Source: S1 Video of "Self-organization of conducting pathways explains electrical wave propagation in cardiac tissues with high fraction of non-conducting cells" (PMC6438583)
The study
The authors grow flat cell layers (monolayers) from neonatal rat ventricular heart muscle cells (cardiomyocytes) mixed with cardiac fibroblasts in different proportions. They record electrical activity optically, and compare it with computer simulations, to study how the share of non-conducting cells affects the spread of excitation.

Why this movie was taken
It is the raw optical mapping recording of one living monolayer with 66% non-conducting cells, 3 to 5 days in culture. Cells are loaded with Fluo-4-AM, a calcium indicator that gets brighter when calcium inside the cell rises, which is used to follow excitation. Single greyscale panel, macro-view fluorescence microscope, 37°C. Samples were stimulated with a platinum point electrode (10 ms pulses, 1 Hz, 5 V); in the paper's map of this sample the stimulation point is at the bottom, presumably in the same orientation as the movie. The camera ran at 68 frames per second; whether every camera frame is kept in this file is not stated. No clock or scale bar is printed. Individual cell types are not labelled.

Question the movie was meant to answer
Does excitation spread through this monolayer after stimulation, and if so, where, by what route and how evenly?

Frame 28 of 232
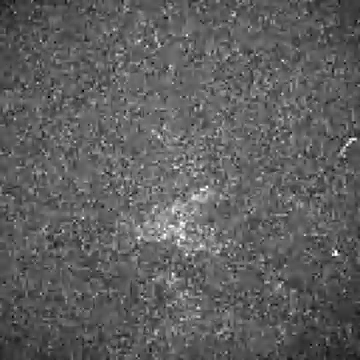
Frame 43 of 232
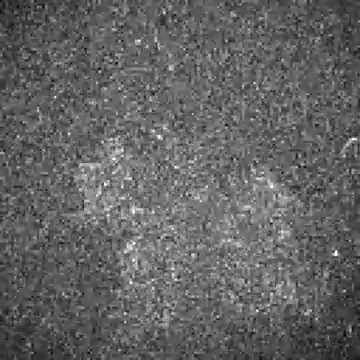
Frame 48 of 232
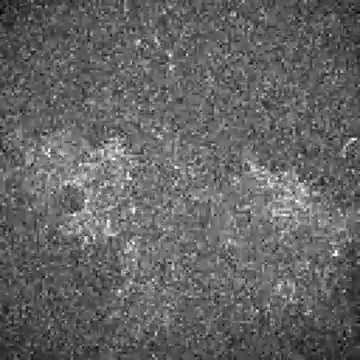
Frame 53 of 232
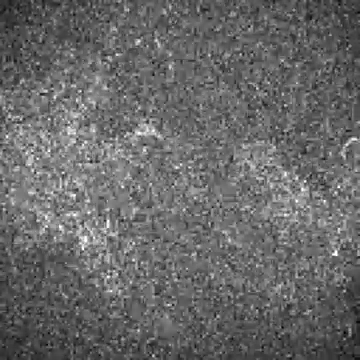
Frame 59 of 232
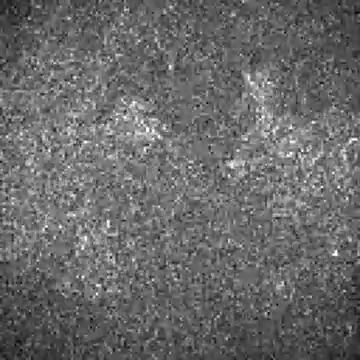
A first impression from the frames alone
The first beat starts from an extra central focus, while the same cluster waits for the edge wave on the second beat. Seen: on beat 1 a small spot lights at about frames 16-20 while the tissue toward the edge is dark. It stays small for about five frames, grows into a cluster, and meets the climbing edge strand only near frame 30. On beat 2 no spot appears there. The strand climbs at 136-141 and the cluster fires at 144-146. Knowledge: ectopic foci occur in mixed myocyte-fibroblast cultures. Inference: a local pacemaker or triggered site in mostly non-conducting tissue, small enough to struggle against its neighbours' electrical load, competed with the edge source. If so, an activation map of beat 1 mixes two sources and is not a clean map of paced spread.

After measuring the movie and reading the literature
Heart-cell sheet sometimes lights from extra spots
In one mixed sheet of heart muscle and non-conducting cells, one of two recorded beats lit up from a small separate spot as well as from the edge, the other lit only from the edge, and a different spot lit alone just before the movie ended.

The cause is not settled: there is no voltage signal, pacing record or second living movie, and a strand one cell wide from the edge to the spot cannot be excluded. What follows rests on one sheet and two complete beats.

In one of the two beats the sheet lit from two places. At frame 16 a patch under a millimetre across brightened in the lower middle, far above noise. It stayed confined about six frames before the cluster around it lit at frames 22-24. Tissue between it and the edge rested until frames 26-29. Activation times form a V, with two fronts meeting near frame 30. On the other beat the same column lit strictly from the edge upward and the patch fired at 147-148. The beat-to-beat interval was 110 frames at the edge, 127 at the patch and 116-118 in four regions farther on.

The first reader was wrong that the edge was dark. The bottom edge rose in the same frame as the patch, and a spot on the very edge was raised several frames earlier. This counts against independence.

A second isolated spot lit at another place at frame 225, before the next edge event, and had not spread when the movie ended. It is one event, but it makes local firing more plausible.

I searched for a hidden path. In the first version the patch was cheaper to reach than almost all control points and times, which favours a strand. That version is biased because both ends are bright. With the ends removed, the patch ranks second in the shortest window, mid-range in the next and near the bottom in the longest. A path like the front seen on beat 2 is ruled out; a strand 50 micrometres wide or less is not, and the paper's stained culture shows such bridges.

I put a locally firing patch at about 55% and a hidden strand at 25%. Pacemaking, electrical load and a role of the non-conducting cells are untested.

The paper describes one origin at the electrode. Its map shows one source and, by eye, agrees with the second beat, not the first. The extra spot is not reported in the passages read or the figures opened. The opened simulations show no detached start.

Several and shifting origins are already known in neonatal cultures, and models expect spontaneous activity with many myofibroblasts. What remains is one two-source beat in a sheet presented as paced from one point: a caution about its map, not a new mechanism.

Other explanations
1. Thin hidden strand from the edge, about 25%. For: (210,356) is raised from frame 6-9, so 7-10 frames were available. In the first path test frames 16-19 gave cost 33.6, below all 9 nulls (38-65), and frames 16-21 gave 39.2, second lowest of 10. With matched windows the spot was again cheapest of 17 in time (33.7 against 39.6-73.0) and of 9 in space for 4 frames, and second of 17 in time and first of 9 in space for 6 frames. That test is biased by the bright ends. With both ends cut off (y 254-306) the spot ranks 2 of 9 in space and 2 of 16 in time for 4 frames, 4 of 9 and 7 of 16 for 6 frames, and last of 9 and 15 of 16 for 9 frames. So there is no consistent path, but not a clean negative: 1-px (about 50 um) injected strands are missed while 3-px strands of amplitude 25 are found. Fig 2 shows muscle bridges well under 50 um wide. Against: the front visible on beat 2 scores 6.3 by the same test, so a path like that was not there; and the strand must carry beat 1 but not beat 2.
2. One pulse exciting two places (field or virtual-electrode effect), about 12%. For: shared onset frame 16; a chance match within 2 frames of a 110-frame cycle is about 4%. Against: beat 2 lit the edge only; (210,356) is earlier than both.
3. Micro-reentry from the previous wave, about 6%. The previous wave is before the recording; the core is at rest in frames 6-14.
4. Compression or noise, about 2%.

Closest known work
Nearest: PMC4452796 (opened). Calcium mapping of neonatal rat monolayers, 1.3-2.8 activation sites per dish in 30 s, intervals up to 3.55 s in one example, with a source-sink argument. Same: several origins in one sheet. Differs: substrate stiffness, spontaneous beating only. What is left as new here: one instance, in a sheet reported as paced and 66% non-conducting, of an inner spot and an edge wave sharing one beat, and the mismatch with the published map.
PMC9541716 (opened): origin switches between consecutive beats in murine cultures; there at the periphery.
PMC5081362 (opened): model; spontaneous activity above 40% myofibroblasts, and cites ectopic activity in co-culture. Differs: the present paper says fibroblasts were not activated.
PMC7904933 (opened): added myofibroblast current gives focal beating in 6 of 7 samples, but in none of its co-cultures without the light-gated channel under the same light.
PMC6130777 (opened): ectopic waves from depolarised areas. PMC5119821 (opened): model ectopic sources near the percolation threshold.
PMC5333918 (not opened): virtual electrodes, relevant to rival 2.

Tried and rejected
My first statement that the path search was simply negative: withdrawn after matched and end-trimmed reruns; it is inconclusive for thin strands. Spot as an island that is late on beat 2: only a gradient there, left 144, right 150-154. Blip at (80,155), frames 17-18: brief, not pursued. 1 Hz pacing: fits neither 68 nor 34 fps cleanly, left open. No electrode visible at the spot in the mean image. The later-region interval shift of 6-8 frames is consistent with early arrival from the spot on beat 1, but slower conduction on beat 2 was not excluded.

